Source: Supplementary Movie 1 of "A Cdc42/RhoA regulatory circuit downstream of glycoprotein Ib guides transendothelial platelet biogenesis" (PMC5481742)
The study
The authors ask how megakaryocytes, the large bone marrow cells that make platelets, position themselves relative to the marrow's blood vessels (sinusoids) and deliver platelets into the blood. They compare normal mice with mice lacking the small GTPases RhoA or Cdc42 in megakaryocytes and platelets, or lacking a working surface receptor, GPIb.

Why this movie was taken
It is the wild-type reference for the intravital movies of mutant mice. The marrow of the skull of a living, anaesthetised mouse is filmed by two-photon microscopy with a 20x water objective. Green: injected anti-GPIX antibody (Alexa Fluor 488), labelling megakaryocytes and platelets. Red: injected 2 MDa tetramethylrhodamine dextran, showing the blood vessels. Yellow is overlap of green and red. Single panel; the printed clock runs from 00:00 to 29:55 min. The scale bar has no printed length; it is 50 µm in the related figure stills. The file is matched by its label and file order; the genotype is not printed in the frames.

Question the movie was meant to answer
How do wild-type megakaryocytes behave, in shape and in position relative to the vessels, over about half an hour?

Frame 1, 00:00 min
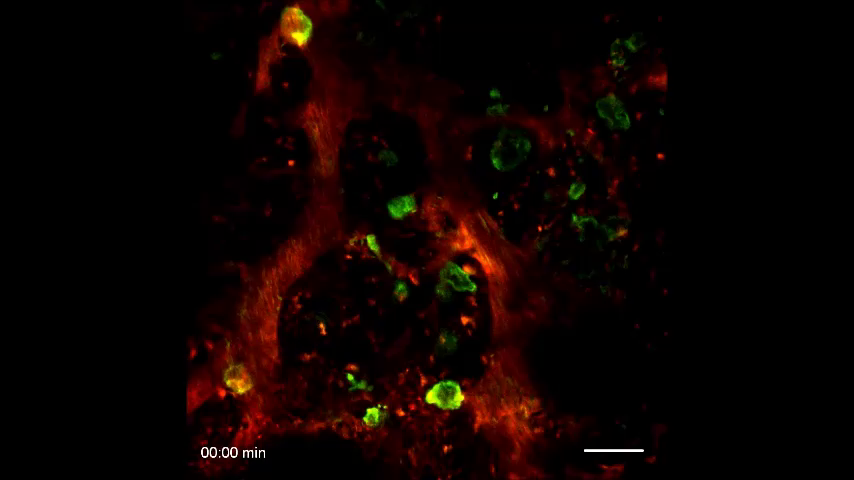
Megakaryocytes here share the skull marrow with a branching network of sinusoids, thin-walled vessels that receive the platelets they make. Each megakaryocyte becomes polyploid, builds a large internal membrane reserve and, in the classical model, pushes proplatelets through the sinusoid wall for flowing blood to shear off. GPIX belongs to the GPIb-IX-V receptor complex, so the antibody marks this lineage. RhoA and Cdc42 control the actin cytoskeleton, and the mutants will test how they and GPIb guide a cell to the vessel and restrain or permit its crossing. This wild-type movie supplies the baseline.

The sinusoids are perfused: dextran fills their lumens, and fine streaks along them probably come from blood cells and labelled platelets moving during the scan. Most megakaryocytes lie in the islands between vessels or against vessel walls; the larger ones, roughly 30 µm across if the bar is 50 µm, are rounded, with GPIX strongest at the rim. Two cells overlap the dextran signal, but one optical view cannot separate cells inside a lumen from cells pressed against it. At the upper margin of the central island, beside a faint dextran-filled channel that leads to the sinusoid, a labelled body tapers into a thin tail, possibly a proplatelet already in a small vessel. Scattered dextran spots between vessels are probably tracer taken up by phagocytes. Whether any cell is migrating remains open.

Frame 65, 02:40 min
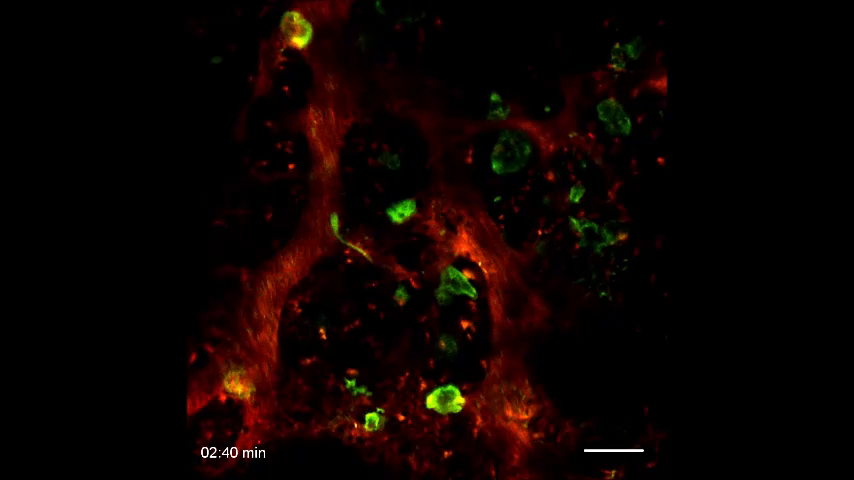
A proplatelet-like GPIX-labelled body is lengthening toward the sinusoid beside the central island, while the megakaryocytes hold their places. The tailed body first looks shorter, partly because its thin tail may leave the focal plane. Its thick head then advances to the vessel margin and bends along it, while the tail end stays almost fixed from about 01:50. The front covers about 40 µm in 2 min 40 s, if the bar is 50 µm, and the body is stretched to about 50 µm from head to tail.

This pace, about 15 µm/min, is far slower than free transport in blood, so the body is probably anchored or adherent. In culture, proplatelets extend by dynein-dependent microtubule sliding (PMC6194603), at only about 1 µm/min, so flow may be pulling here, although active crawling is possible. No parent cell is visible, and I see no fragment released. The tail overlaps faint dextran, so the body probably lies in a small connecting vessel that opens into the sinusoid.

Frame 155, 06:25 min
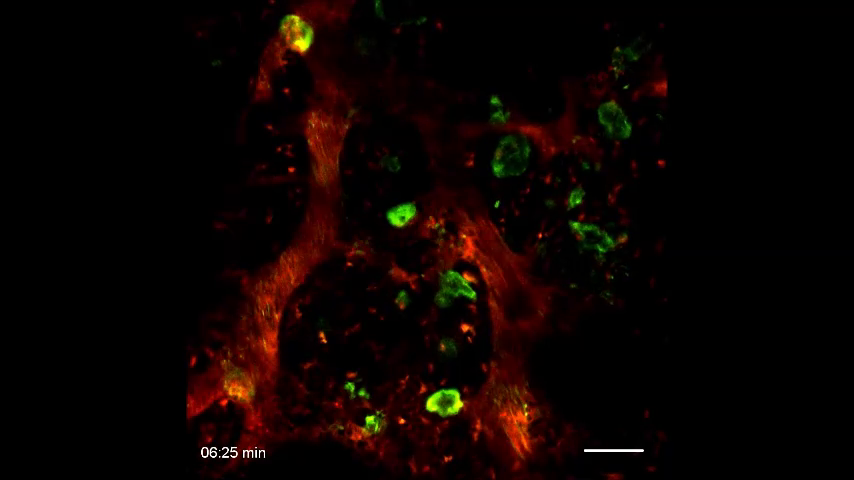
The proplatelet-like body has probably broken away from its thread and moved off along the sinusoid margin, while the megakaryocytes around it stay in place with only minor changes in outline. The head creeps only a few micrometres until about 03:20, still joined to the thread. By 03:30 an unlabelled gap opens behind it and it speeds up at once, leaving part of the thread at its old site. It then covers about 55 µm by 04:30, if the bar is 50 µm, before slowing, thinning and almost fading by 06:25.

The jump in speed at the moment the gap appears fits release from a tether under flow. The head still travels at only about 1 µm/s, so it probably drags against the wall instead of moving freely in the stream. The break is not proven: a very thin or out-of-focus bridge could span the gap, and the fading cannot distinguish departure in depth from dispersal. The remaining thread shortens into specks by 04:20 and is gone soon after, its fate unseen.

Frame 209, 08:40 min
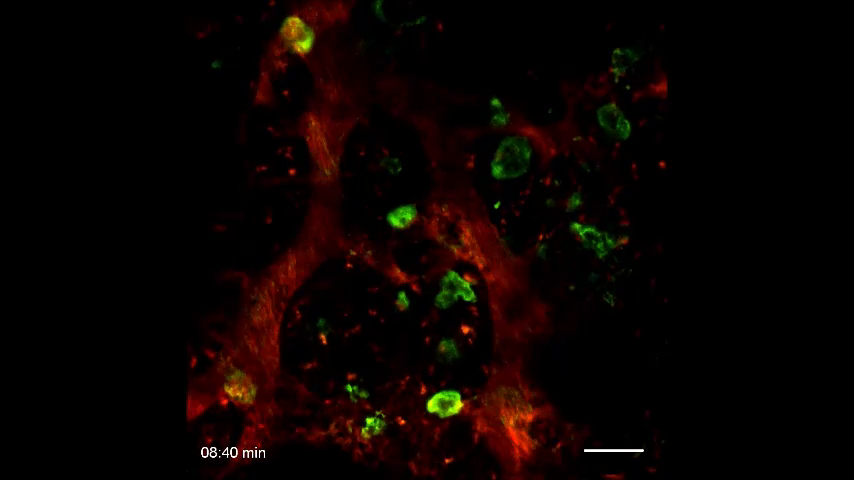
The strongly GPIX-labelled megakaryocyte low in the central island sends a thin process toward the neighbouring sinusoid, while all the large cells stay anchored. A nub appears on its vessel-facing side at 06:40 and is drawn into a faint thread by 07:00. After fading, the process is clear again from 08:00 as a thread with a small bead at its end, and it holds there until 08:40, reaching roughly 10 µm if the bar is 50 µm. A beaded tip on a thin shaft fits an early proplatelet, and here the likely parent cell is in view. An exploratory protrusion, or a labelled strand lying against the cell, could look similar, and I see no crossing into the lumen.

The lobed megakaryocyte higher in the island deepens the notch on its underside without moving toward the vessel; local actomyosin tension could do this, and so could a small change in focal depth.

The earlier detached body does not reappear, but one small labelled piece sits still in the channel from 06:30, perhaps a platelet-sized remnant stuck to the wall. Streaks persist in the sinusoids, consistent with continued flow.

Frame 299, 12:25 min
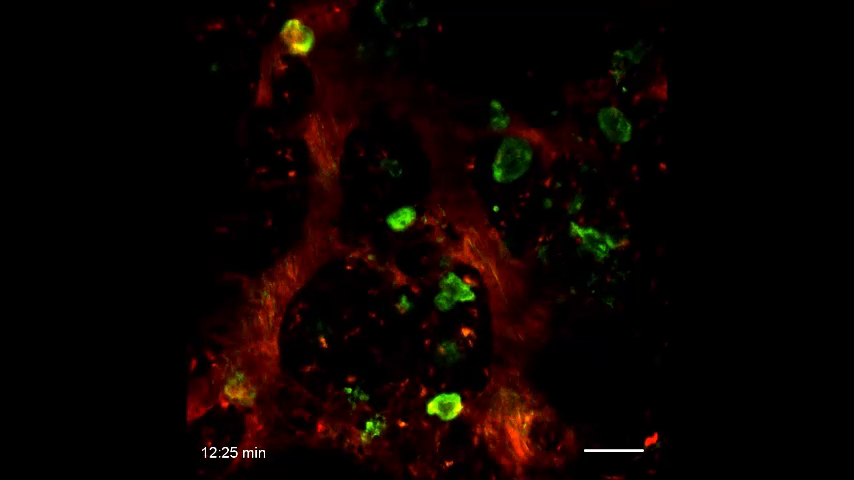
The process on the low, strongly labelled megakaryocyte probably breaks off and leaves along the sinusoid margin, the only apparent release in these minutes with a candidate parent in view. The bead moves away from the cell from 08:45. By 09:10–09:20 a short labelled streak lies beyond an unlabelled gap of roughly 10 µm, and at 09:55 it is at the vessel edge, about 20 µm from where it started if the bar is 50 µm. It is lost by about 10:10. Its pace, about 0.3 µm/s, resembles that of the first tailed body before it came free, so flow may be drawing it out. The streak is faint, and a passing strand that had only touched the cell is not excluded.

The cell body stays put. It shows a shallow indentation opposite from about 09:20 and a small blunt point at 12:25. The lobed megakaryocyte keeps its footprint while the notch on its underside fills in by 12:25 and its lower lobe becomes more distinct. Cortical actomyosin could reshape cells this way, although slight changes in focal depth would also alter their outlines.

A faint GPIX-labelled patch near the lobed cell by 11:50 has no visible link to it. By 12:25 new labelled material has reached the small channel above the island.

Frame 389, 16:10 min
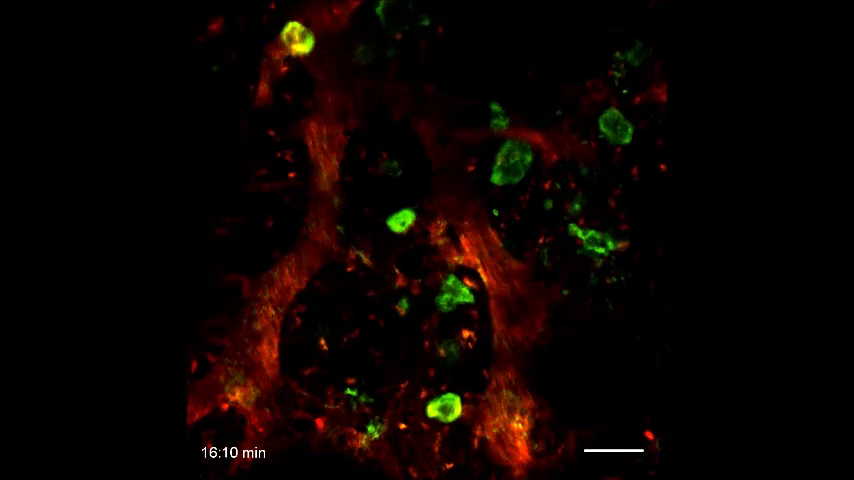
A second proplatelet-like strand leaves through the small dextran-filled channel along the upper margin of the central island and breaks into pieces, while the megakaryocytes stay put. GPIX-labelled material creeps along the channel from 12:25 to 13:40. By 14:00 it is a beaded thread, its swollen head pointing toward the sinusoid. The head reaches the vessel margin and by 14:55 is separated from the thread by a gap. It then dims but can be followed along the margin, about 40 µm beyond its 14:20 position by 16:10 if the bar is 50 µm. A second piece comes off the thread by 15:50 and follows the same path, leaving a short remnant in the channel.

This strengthens the idea that such bodies travel through a connecting vessel and are drawn out by flow, because the pieces take the route of the first one in the same direction. Shedding piece by piece fits fragmentation of a proplatelet. Again no parent cell is visible, so the strand may have formed elsewhere.

The low, strongly labelled megakaryocyte largely loses its indentation by 14:20, so that change is reversible remodelling or a small focal shift. The patch beside the lobed cell also fades.

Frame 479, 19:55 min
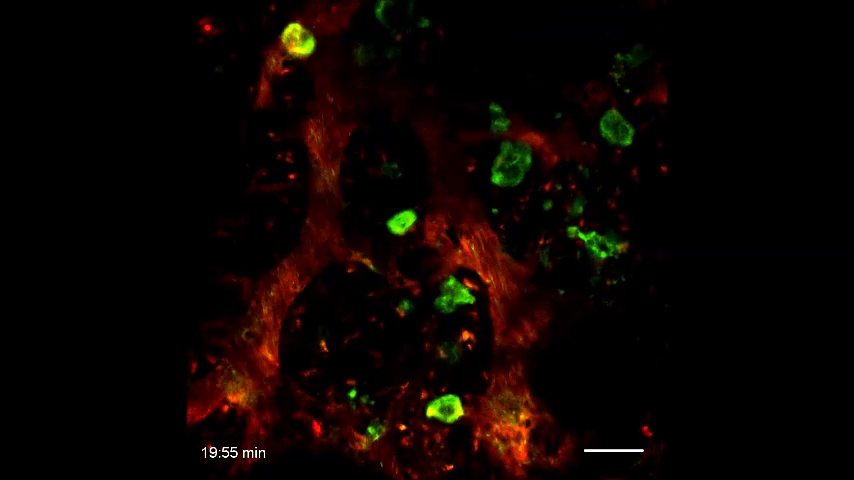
The pieces of the second strand speed up and run away along the sinusoid margin, while the megakaryocytes hold their positions and none extends a sustained process into a sinusoid. The first piece covers about 55 µm between 16:25 and 17:40, if the bar is 50 µm, peaking near 1.5 µm/s before it slows. A second follows on the same track, seen from about 17:05 to 18:15. Both move slower than free flow would carry them, so they probably roll or drag along the wall, as the first detached body did. From about 17:00 new GPIX-labelled material enters the channel and creeps toward the sinusoid, covering roughly 15–20 µm by 19:55.

The slight common displacement of the megakaryocytes is tissue drift, not migration, because separate cells and vessels shift together. The low, strongly labelled cell becomes a little more angular, with blunt corners by 18:00. Cortical actomyosin could do this, but a focal shift would too.

A small GPIX-labelled body farther into the island shortens to a compact spot by about 17:25 and stays there. It may be a retracting process or a retained fragment, since its parent cell is not visible. The moving pieces have no visible parent either, so local release remains likely but unproven.

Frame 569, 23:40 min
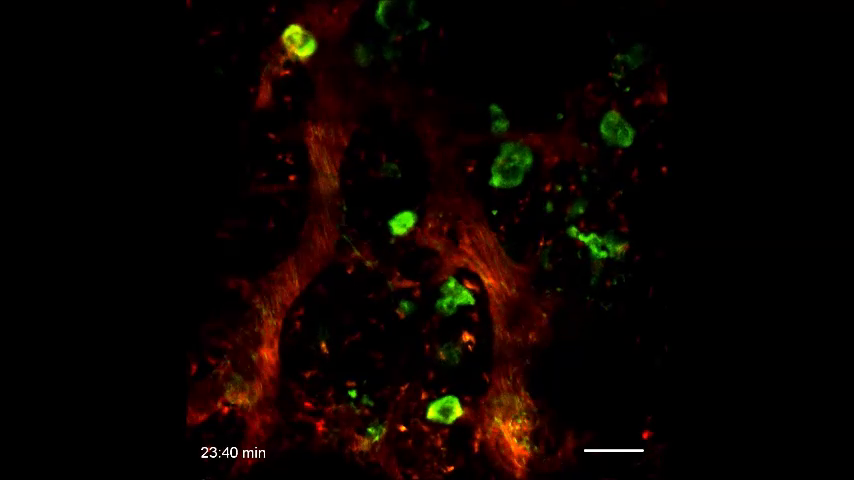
A third proplatelet-like strand is probably being drawn out through the small channel above the central island, while the megakaryocytes stay at their sites. The GPIX-labelled material that was already creeping along the channel moves on in the same direction, its front advancing about 25 µm between 21:00 and 23:30 if the bar is 50 µm. Its shape changes from a short, partly branched streak at 21:40 to a thin, straight thread by 22:25, and by 23:40 a faint, interrupted line reaches the neighbouring sinusoid margin and turns along it, spanning about 50 µm. At about 10 µm/min it moves slowly, as the earlier strands did before they came free. Repeated use of this route supports a connecting vessel in which flow stretches the strands. Separate platelets in file could look similar, and again no parent cell is visible.

The lobed and low, strongly labelled megakaryocytes change their outlines only slightly, and neither sends a sustained process into a sinusoid. Long GPIX-labelled streaks beside the lobed cell at 22:25 are shorter and fewer by 23:05, consistent with platelets or fragments in transit. The dextran signal beside the large upper megakaryocyte dims by 23:40, from either altered local perfusion or a small focal shift.

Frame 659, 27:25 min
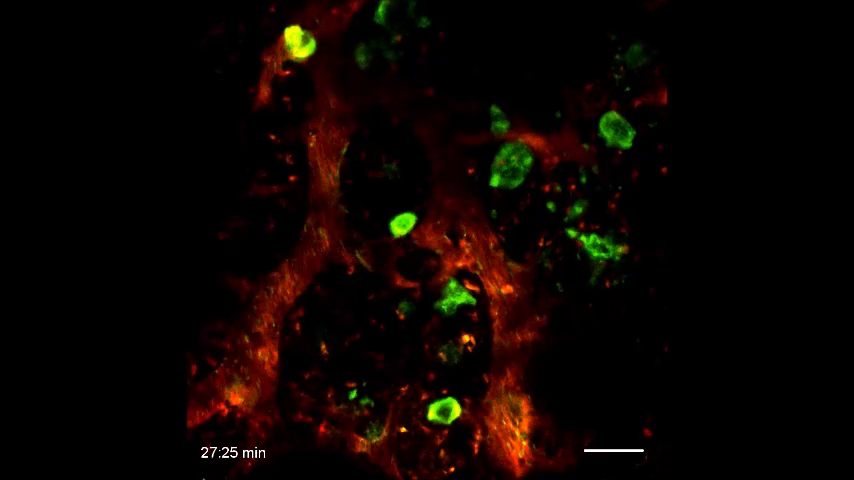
The third strand sheds a piece into the sinusoid and another strand follows it down the channel, while the megakaryocytes stay at their sites. At 24:20 a labelled piece sits at the sinusoid margin, apart from a short streak left in the channel. It pauses there until about 25:00, then moves along the margin, covering about 55 µm between 25:30 and 27:30 if the bar is 50 µm. This is the route and pace of the earlier detached pieces. Behind it a thread lines the channel again at 25:30, nearly disappears at 26:10 and returns by 27:25 as new material creeps forward. Successive strands or platelet groups fit this better than one steadily growing proplatelet.

The lobed megakaryocyte looks more triangular by 25:30 without leaving its footprint, and neither it nor the low, strongly labelled cell enters a vessel.

A dextran-rich, GPIX-poor body appears in the sinusoid beside the lobed cell from about 25:20 and moves some 20–25 µm by 27:00, then stops. At about 14 µm/min this is crawling speed, so it is probably a tracer-laden leukocyte on the wall. Dextran beside the large upper megakaryocyte recovers by about 25:00, so its earlier dimming was transient, not lasting loss of perfusion.

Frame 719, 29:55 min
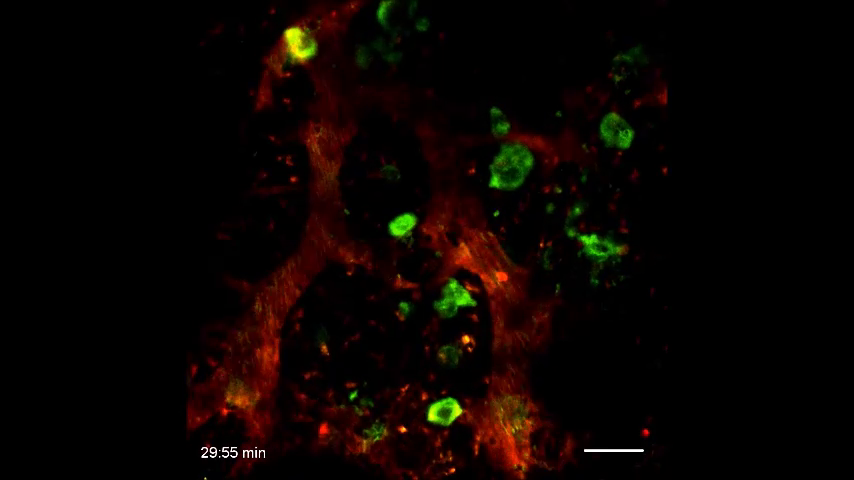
The last strand in the small channel is swept into the sinusoid within seconds, while every megakaryocyte keeps its site and none commits its cell body to a vessel. The strand is brightest at 27:50 and shortens to a compact piece at 28:10. At 28:20–28:25 a labelled line stretches from the channel to the vessel margin, by 28:30 most of it lies along that margin, and by 28:40 it is gone. The move of some 30 µm in about 5 s, if the bar is 50 µm and it is one strand, is faster than any earlier piece and fits release into flow with little wall contact. Small GPIX-labelled pieces then appear in the channel itself at 29:05–29:35, probably the next material to arrive. The parent of these strands remains unseen, so local release is unproven.

The lobed cell's lower lobe stands out more from 29:30, and a faint fringe becomes clearer below the small bright cell beside the channel. Because other cells and vessels change sharpness or brightness then, a slight focal shift may explain both.

The dextran-rich body in the sinusoid stays put until 28:40, then lies about 8 µm farther along by 29:05, if the bar is 50 µm. Such stop-and-go movement fits an adherent leukocyte better than free flow.

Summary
Megakaryocytes in this marrow live in islands between perfused sinusoids. Their polyploid bodies stay in place, and platelets are thought to leave as proplatelets drawn into flowing blood. Over 29:55 min the traced GPIX-labelled cells shift together with the tissue, by about 13 µm if the bar is 50 µm, and stay within about 2 µm of that common drift. Their edges change modestly. Some cells brighten while others fade throughout, so a slow focal drift may explain much of this, with cortical actomyosin as the other candidate.

Thin labelled bodies change much faster. One lengthens from 00:00 to 03:20, comes free at about 03:30 and moves along the sinusoid margin. The low, strongly labelled cell shows a nub at 06:40 and a bead-tipped process at 08:00–08:40, which separates by 09:20 and moves along its own sinusoid margin until about 10:10. Further strands pass through the small channel above the island: one breaks into at least two pieces that run along the margin from 14:40 to 18:15, one sheds a piece that travels from 25:00 to 27:30, and one is swept out at 28:20–28:40. Most creep at about 0.1–0.4 µm/s in the channel, then reach about 0.5–1.5 µm/s or more once free. Flow probably stretches and then carries them. Streaks in the sinusoids persist throughout, consistent with continued perfusion.

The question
The movie answers this well for behaviour and partly for mechanism. Wild-type megakaryocytes are mostly rounded or lobed, lie between or against sinusoids, and stay put; comparing 00:00, 16:10 and 29:55 shows this. It agrees with other skull-marrow imaging, in which megakaryocytes were sessile, with a median velocity near 0.4 µm/min (PMC5527048). No cell body is seen to enter a lumen. What moves is thin, proplatelet-like material, which lengthens, parts from its tether and travels along the vessel margin (03:20–04:30, 14:20–17:40, 25:00–27:30). One such piece probably came from a visible cell (06:40–09:55); the parents of the channel strands are never seen. A single optical view cannot settle whether the cells overlapping dextran are inside vessels, and one field cannot show what RhoA, Cdc42 or GPIb do.

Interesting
First, strands repeatedly use one small channel, always in the same direction (02:40, 14:20, 23:40, 28:25). An unseen upstream megakaryocyte may be shedding proplatelets in bursts, or the channel may align passing platelets. Repeated use and direction are fairly certain; the source is not. Fast z-stacks with a genetic megakaryocyte reporter, tracing strands back, would test it.

Second, a diffuse GPIX patch within the outline of the lower sinusoid beside the central island grows steadily brighter from 06:25 to 29:55, while flow streaks persist. Several cells elsewhere brighten in the same gradual way, so it is probably a megakaryocyte above or below the lumen coming into focus, but a cell or platelet aggregate held in the lumen is possible; z-stacks with an endothelial label would decide.

Third, a dextran-rich, GPIX-poor body advances in steps along the sinusoid beside the lobed cell (25:20–29:05). It is probably a crawling leukocyte carrying tracer, with moderate confidence, since it may not be one body throughout. Ly6G or monocyte labelling, with integrin blockade, would test this.

